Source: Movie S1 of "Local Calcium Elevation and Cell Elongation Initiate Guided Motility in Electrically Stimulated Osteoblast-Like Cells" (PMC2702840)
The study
The authors expose two cultured osteogenic cell types, primary osteoblasts from fetal rat calvaria and human SaOS-2 cells, to direct current electric fields of different strengths. They examine cell shape, cytoskeleton, movement and intracellular calcium, with and without calcium ions.

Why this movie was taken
It is the migration recording for the rat calvarial osteoblasts, exposed to 5 V/cm for 5 h. Cells sit in a channel slide at 37°C; current reaches them through agar bridges, and migration assays were done in culture medium. It is a single-panel, label-free differential interference contrast (DIC) time-lapse, so grey levels show surface relief and no marker is used. The printed + (top left) marks the anode side and − (bottom left) the cathode side, so the field runs vertically in the picture. There are 300 frames; no clock or scale bar is printed, and the frame interval and the exact time span of the file are not stated.

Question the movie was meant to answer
Do the cells change shape, orientation or position during exposure to the field, and if so, how relative to the two electrodes?

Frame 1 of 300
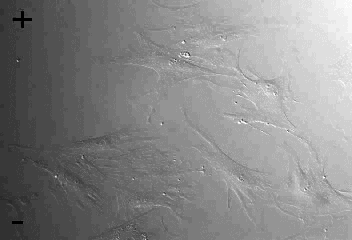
These are primary osteoblasts from fetal rat calvaria, bone-forming cells that crawl over a surface and lay down matrix. Each normally pushes out a thin lamella by actin polymerisation, grips through integrin adhesions, and pulls its body and rear forward with actomyosin. Without a directional cue, the choice of leading edge is largely random. The experiment imposes such a cue: at 5 V/cm, a cell spanning roughly 50 µm along the field would see about 25 mV from end to end. In other cells, such fields can shift membrane potential differently on the two sides, redistribute charged surface proteins, and bias calcium entry and cytoskeletal signalling, so protrusion and retraction become polarised.

At the start, the osteoblasts are well spread, very flat and sparse enough to leave open substrate, so they have room to move. Long, concave margins strung between pointed corners suggest contractile tension between anchored adhesions. Fine parallel striations in the broad cell group toward the cathode are probably stress fibres or membrane folds over them. Cell axes are mixed: several lie obliquely, others nearly across the field, and processes point in several directions. No common polarity toward either electrode is evident, although a single frame cannot show migration or establish that the field has yet had no effect.

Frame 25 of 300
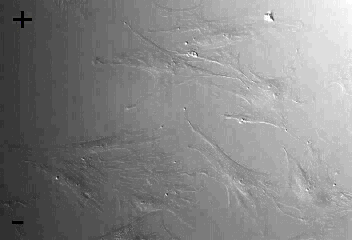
The osteoblasts are pulling in thin margins faster than they are moving their bodies, so this early phase is mainly reshaping. In the central cell, the end pointing toward the anode sharpens and draws back a little, leaving a fine strand with a small knob ahead of it, probably a retraction fibre still held by an old adhesion. Near the anode, the upper cells' processes narrow into taut lines with pointed tips, and the broad concave margin between neighbours fades into thinner strands. The slender cell below them loses its side branch, and its long extension thins.

Actomyosin contraction combined with adhesion release would explain this; field-driven calcium or Rho signalling is a possible trigger, but neither is visible here. Retraction also occurs on margins that do not face the anode, and the broad cathode-side group changes little. Most bodies remain near their starting places with oblique axes, so no common alignment or directed migration is established yet.

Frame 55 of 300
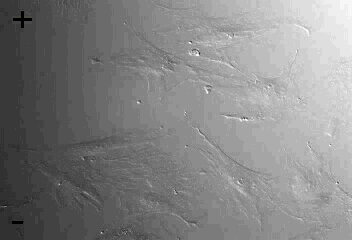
The osteoblasts are now losing anchorage unevenly, and the central cell retracts at both ends. Its anode-facing tip shortens slowly, then recoils more abruptly late in the interval, leaving the small knob nearly in place across a gap. This supports the earlier retraction-fibre reading: actomyosin tension probably builds until an adhesion or strand yields. Meanwhile the fan of prongs on its cathode side thins and is reduced to a narrow forked tail, so its retraction is not selective for the anode. The cell body has barely followed.

The slender cell also withdraws its long side extension, leaving a shorter spindle lying nearly across the field. In the upper group, the cathode-side margin breaks up and reorganises, while a concave edge forms between processes on another side. New edges are not confined to one electrode: the uppermost cell shows a curved margin extending sideways, and a cell near the cathode draws out a pointed, oblique process.

Within the broad cathode-side group, a granule in one oblique cell begins to creep along that cell's axis toward the cathode, the first small hint of body movement or of transport inside the cell. Ordinary remodelling could still explain all of this, and alignment across the field is only suggested.

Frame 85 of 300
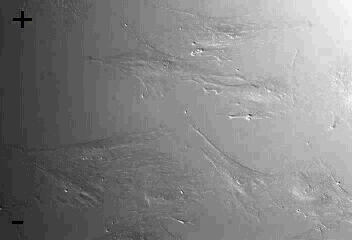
Adhesion release is now spreading to more cells, and several of the lost processes pointed toward the anode. The cell on the cathode side, beyond the central one, holds a long anode-pointing process at first, then abruptly lets go. The process collapses toward the body and leaves a small remnant on the substrate, as expected when actomyosin tension tears a tip from its old adhesion. The central cell also loses its secondary anode-facing prong, late in the interval.

Its main anode-facing tip, however, thins and creeps back toward the stranded knob, so the earlier recoil was not the start of steady withdrawal.

In the upper group, the uppermost cell's sideways curved margin collapses to a thread and an internal process withdraws, while a small cathode-pointing prong forms and one process lengthens slightly across the field. The spindle shortens but stays transverse. Retracting field-parallel processes while keeping transverse ones would gradually realign cells.

Most bodies hardly move. The exception is the oblique cell in the cathode-side group: its granule and its raised centre both slip further toward the cathode, and its anode-side tail shortens, which looks more like slow crawling along its own axis than transport of one granule. One cell does not show that the field directs it.

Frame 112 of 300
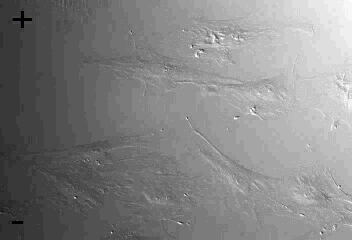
The osteoblasts near the anode are shedding field-parallel processes and becoming more elongated across the field. The long anode-pointing process on the upper group collapses early, leaving a knob at its old tip. The uppermost cell also withdraws its oblique anode-side extension. Loss is not only anode-facing: a cathode-pointing fan thins and shortens, and the margin there draws into a taut line. Actomyosin tension between surviving transverse adhesions would explain this shape; selective adhesion loss under the field is plausible but unproven.

The small spindle, so far transverse, bends into a triangle, then its outer arm breaks from a stranded tip as its body moves anodeward into the neighbouring cell's margin. It may therefore be a tethered piece of that neighbour rather than a separate cell.

The central cell rejoins its knob through a thin strand, and the knob itself is tugged slightly cathodeward, so its anode-side recoil was reversible and the link now carries tension. Its body hardly moves. In the cathode-side group, the oblique cell keeps sliding slowly toward the cathode while the transverse margin beside it stays put. Realignment near the anode is clearer; cathodal movement so far belongs to one oblique cell.

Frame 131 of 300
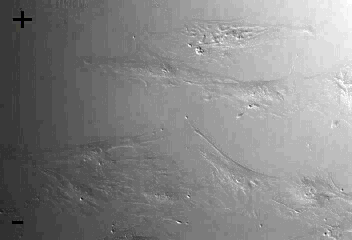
The osteoblasts keep losing cathode-facing as well as anode-facing processes, which argues against a retraction response confined to one electrode. The central cell's last cathode-pointing tail, the remnant of its earlier fan, persists and then collapses abruptly late in the interval, leaving a dot near its old tip. A cathode-side process of the upper group shortens, and a cell beside that group loses a curved strand early. Each fits actomyosin tension tearing weakly attached ends free, but adhesion turnover is not visible here.

Transverse ends fare better. The uppermost cell flattens into a longer spindle between nearly straight margins, and a tip of the broad cathode-side group lengthens slightly across the field. Stress fibres between the surviving lateral adhesions could stabilise this axis. The tethered piece draws further into its neighbour, supporting the earlier suspicion that it belongs to that cell.

Alignment across the field is strengthening near the anode, but the central cell stays oblique and its body almost stationary. The granule of the oblique cathode-side cell creeps on toward the cathode, mainly along the cell's own axis, so movement and alignment are not yet the same response.

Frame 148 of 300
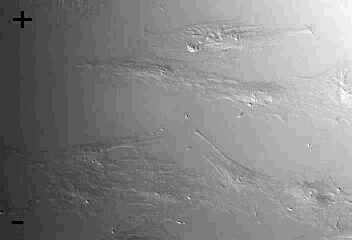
The upper osteoblasts are consolidating their transverse shape and showing what look like broad edges facing the cathode. In the upper group, the faint oblique sheet on the anode side of the left cell disappears, while that cell's lateral end stays extended. Its neighbour gains thin curved margins on the cathode side, first as a short arc, then as a longer scalloped front. These are probably actin-driven lamellae, although thinning of an existing sheet could also make its rim stand out. Direction in other osteoblasts is not settled: rat osteoblast-like cells were reported to move to the cathode, human primary ones to the anode (PMC6920109). The granular cell centre behind the new edge has advanced only slightly.

On that cell's other side, a neighbour spreads a thin, finely striated sheet laterally toward it and the gap between them closes, so contact could also shape its edges.

Within the broad cathode-side group, surface striations become more continuous across the field, perhaps as stress fibres reorganise under lateral tension, and the oblique cell's granule continues toward the cathode. The central cell keeps its oblique axis and its strand to the anode-side knob, so alignment remains uneven between cells.

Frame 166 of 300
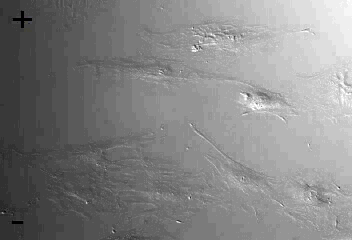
The right-hand cell of the upper group abruptly gives up its flat, stretched shape. Through most of the interval it stays drawn out alongside its left neighbour. Then, within one sampled step late in the interval, its transverse arm recoils and the granular body bunches into a compact, steeper mound. Pulling in on several sides at once while thickening would fit the start of mitotic rounding, when adhesions disassemble and cortical tension rises; sudden loss of a lateral adhesion is the alternative. The neighbour keeps its transverse axis, and a smooth strand still runs past the mound's anode side. The cathode-side rim also remains, now as a concave arc, so it looks more like an anchored, tensed edge than the advancing lamella suggested earlier.

The central cell's anode-side knob finally lets go at about the same time and is drawn partway back to the tip. A transverse tip of the broad cathode-side group also shortens, leaving a dot behind, so transverse ends are not always favoured. In the same group, the oblique cell has stopped advancing, while its surface striations begin to turn toward the transverse axis. The recoil changes the upper cell's shape, but it is not evidence of cathodal migration.

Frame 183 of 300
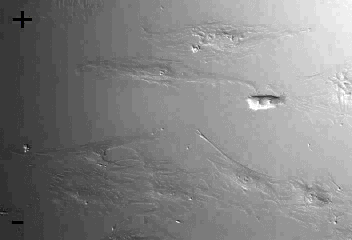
The right-hand cell of the upper group has rounded up, most likely to divide. It quickly pulls into a tall, steep-sided body, briefly leaving thin retraction fibres at its corners, including the ends of the cathode-side rim. Most of these then thin or disappear. The compact shape holds for much of the interval before changing abruptly: the cell lengthens slightly across the field and a notch appears midway, possibly the start of a cleavage furrow. Cortical actomyosin tension and adhesion loss would drive rounding, and a spindle lying across the field would explain the notch. Chromosomes are not resolved, so detachment or cell death remains possible. This strengthens the mitotic reading of the earlier recoil, which therefore says little about field alignment.

Its left neighbour stays transverse. The central cell draws its freed knob fully into its anode-facing tip early in the interval, and the tip ends further back, but its body barely moves. The oblique cell in the cathode-side group holds its position too, so no steady cathodal movement is visible in this stretch.

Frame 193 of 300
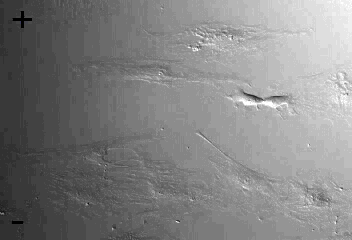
The right-hand cell of the upper group is completing division, which makes detachment or death an unlikely reading of its rounding. The midway notch deepens quickly into a narrow waist, as expected when an actomyosin ring contracts between separating chromosome sets. The two daughters remain joined there, probably by an intercellular bridge, so final separation is not established. They then respread more slowly: pointed processes grow from their outer corners, and both bodies lengthen and flatten as adhesions and actin-driven edges presumably re-form.

The daughters separate across the field, implying a transverse spindle. In other cells, spindles often follow the mother's earlier long axis and its retraction fibres; this mother was stretched transversely before rounding, so the field may have acted only indirectly, if at all. One division cannot decide this. New processes extend laterally and obliquely, including toward both electrodes, with no clear cathodal bias. The neighbour's hooked end fades and shortens, while the central cell and cathode-side group hardly move.

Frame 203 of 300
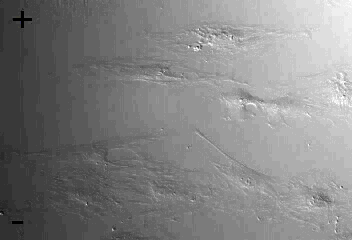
The two daughters are flattening back onto the substrate and spreading mostly into the open space on their cathode side. They stay tall at first. The right daughter's outer end then broadens into a sloping sheet, and thin, curved margins appear beyond the left daughter's cathode-facing edge. By the end the steep relief of both bodies has faded, as expected when cortical tension drops after mitosis and actin-driven lamellae form new adhesions. A rounded contour emerges in the left daughter, perhaps its re-formed nucleus or a membrane fold. The waist becomes hard to trace, but complete separation is not shown.

The last note found no cathodal bias in the new processes; these later sheets do show one. The field may favour protrusion there, but the neighbour's strand lies on the anode side, so contact inhibition and free substrate could explain it too. The right daughter also spreads laterally. The central cell's body and the cathode-side group stay almost in place, so this is directional respreading, not established migration.

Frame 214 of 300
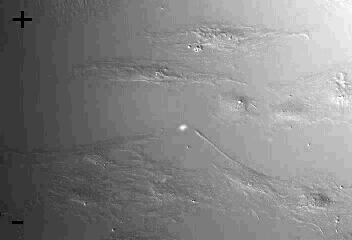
The two daughters are leaving mitotic shape behind and settling into separate, flat cells. Their steep relief keeps fading, and the shadowed band that joined them breaks into two low mounds with smooth ground between, so any remaining intercellular bridge is below what DIC resolves here. Falling cortical tension and new adhesions would explain this slow flattening.

The left daughter's rounded contour shrinks to a short oblique line, which favours a membrane fold over the re-formed nucleus I suggested. The small curved margins on the cathode side fade instead of marching outward, leaving a faint rim on the left daughter and a scalloped edge on the right one that runs laterally toward the neighbouring cell. Yet the mounds themselves shift toward the cathode, the right one more: both its anode-side shadow and its cathode-side bright flank move the same way, which flattening alone would not do. The cell bodies are therefore beginning to follow the cathode-side sheets, although unequal respreading could still cause this.

The upper cells stay stretched across the field. The central cell keeps its oblique, anode-pointing process and body position, so even after this long an exposure its realignment lags behind theirs.

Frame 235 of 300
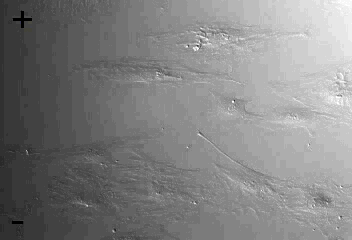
The daughters are now turning from rounded, settling cells into polarised, spindle-like ones, with their main extensions lying mostly across the field. The left daughter quickly forms a dark concave margin facing its sister, slung between two pointed arms; the cathode-side arm then slowly lengthens and swings toward the transverse axis, while a fainter tapered process grows from the opposite side. Actomyosin tension between new adhesions would produce that arc. It replaces the short oblique line, which was therefore perhaps the start of this edge rather than the membrane fold I favoured.

A refractile granule in the left daughter drifts steadily away from the sister, across the field, with almost no displacement toward either electrode; mutual repulsion or respreading could explain this. The raised centres of both daughters nevertheless keep easing toward the cathode while they move apart. The right daughter also draws out laterally, and a thin cathode-pointing strand appears beside it.

In the cathode-side group, the formerly oblique cell is turning: its surface striations now lie roughly 20° from the transverse axis, down from nearly 40° at the start. The central cell's anode-facing tip shortens slightly and thickens, consistent with slow retraction, while its body stays put.

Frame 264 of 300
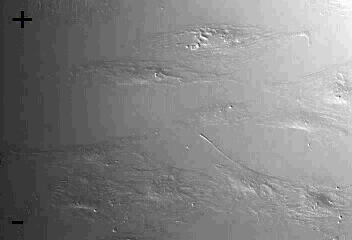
The daughter cells keep flattening while tension redraws their edges across the field. The left daughter's dark concave margin facing its sister fades gradually, and a low, striated process extends sideways from its opposite end, so the arc was a transient edge of a cell still respreading. The right daughter loses its cathode-pointing strand in the first half of the interval. Its cathode-side rim then sharpens into a nearly transverse ridge. Strand release followed by actomyosin tension along the rim would explain this order, but the ridge and the raised body behind it also edge toward the cathode, closing a little on a substrate dot that stays put. The left daughter's granule now shifts about as much cathodeward as sideways, so both sisters share a slow cathodal drift.

The uppermost cell becomes a striated transverse lens, probably with aligned stress fibres, although a small cathode-pointing hook appears late at its lateral tip; its body does not move. The central cell's oblique anode-facing tip shortens only slightly. A rounded contour emerges in its body beside the small ring and dots visible since early in the recording. Those are probably its nucleus and nucleoli, so the new contour is more likely a membrane fold or vacuole. Transverse shaping and slow cathodal displacement now occur together in the daughters.

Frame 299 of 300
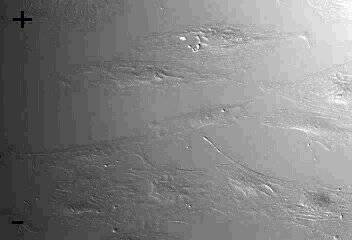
The two daughters are finishing their respreading as flat, drawn-out cells lying mostly across the field. The left daughter's anode-facing margin sharpens early into a long, slightly oblique line, while its sister-facing end forks around a concave edge, as expected of tension between adhesions. Its far end grows into a long, low tail that slants toward the cathode and reaches the margin of the cathode-side group. Its granule keeps drifting away from the sister, with a small cathodal component. The right daughter gains a thin curved edge on its cathode side late, probably a new lamella or strand, and its raised body edges a little further that way.

The central cell's anode-facing tip slips back slightly in the second half, yet its body stays put. Its rounded contour opens into an oblique crescent, which favours a membrane fold. In the uppermost cell, granules border a smooth round area, perhaps the nucleus; a bright body appears abruptly beside them, possibly a vesicle or attached debris.

Over the whole recording, these osteoblasts lose many field-parallel processes and align unevenly across the field. Several also move modestly toward the cathode: both daughters, and the once-oblique cell of the cathode-side group. Others hardly move, and without an unexposed control the field cannot be named as the cause.

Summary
Osteoblasts balance actin-driven spreading, integrin anchorage and actomyosin tension; a field could bias any of these. Times are frame numbers (about 1 min each only if the file spans exactly 5 h); many frames repeat, so an abrupt event means within 2–4 frames. At frame 1 the cells are flat, with mixed axes. Through frames 25–131 they lose many processes, often by slow thinning then sudden recoil, toward both electrodes; the central cell's cathode-facing fan shrinks by 55. By 112–148 the upper cells are stretched across the field. An oblique cell in the cathode-side group slides cathodeward from about 30 to 148, pauses, and turns from nearly 40° to about 10° from the transverse axis by 299. One upper cell starts to round up around 163–166, furrows by 184, and its daughters flatten from 193 onward into elongated, mostly transverse cells. The central cell's anode-facing tip rejoins its stranded knob by 112, pulls it in by 172, and ends well back from its starting point. Loss of field-parallel adhesions while transverse ones persist probably drives the reshaping; adhesions and signals were not visible.

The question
Yes for shape and orientation, and partly for position. Most followed cells become roughly perpendicular to the anode–cathode axis (1, 112, 166, 299), including the once-oblique cathode-side cell; the central cell stays about 30° oblique throughout. Against fixed substrate dots, several cells shift modestly toward the cathode: the right daughter's raised body by about three-quarters of the rounded mother's length between 193 and 299, the left daughter's less, and a granule in the cathode-side cell by about that full length over the recording, along with the cell's raised centre. The upper group's left cell shifts slightly the same way. The uppermost and central bodies hardly move, and no followed cell body shows a sustained move toward the anode. Lateral displacement is often as large, and respreading contributes in the daughters. SaOS-2 cells in a companion recording at the same field strength also become transverse, which supports a field effect on alignment. With few cells, no tracked nuclei and no unexposed control, the cause and a general cathodal bias remain unproven.

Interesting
1. One osteoblast divides with its daughters separating across the field (184–193). The field may orient spindles indirectly, through the mother's transverse shape and retraction fibres. Division is near certain; the link is a guess from one event. Test: image labelled chromosomes in many divisions, with and without field, on micropatterns that fix the mother's axis independently.

2. The central cell's tip recoils from its knob (55), then reconnects (85–112). An old adhesion or residual strand may guide regrowth, giving cells a memory of former contacts that slows realignment. Recoil and reconnection are fairly certain; the mechanism is not. Test: image labelled paxillin and membrane, and cut strands by laser.

3. Neighbours respond unequally: one oblique cell slides cathodeward and then turns transverse, while the central cell, starting at a similar angle, does neither through 299. Adhesion strength, contacts, differentiation or cell-cycle stage could set sensitivity. The difference is clear; its cause is unknown. Test: track many isolated cells, then relate alignment and displacement to adhesion, cell-cycle and alkaline phosphatase markers, and reverse the field.

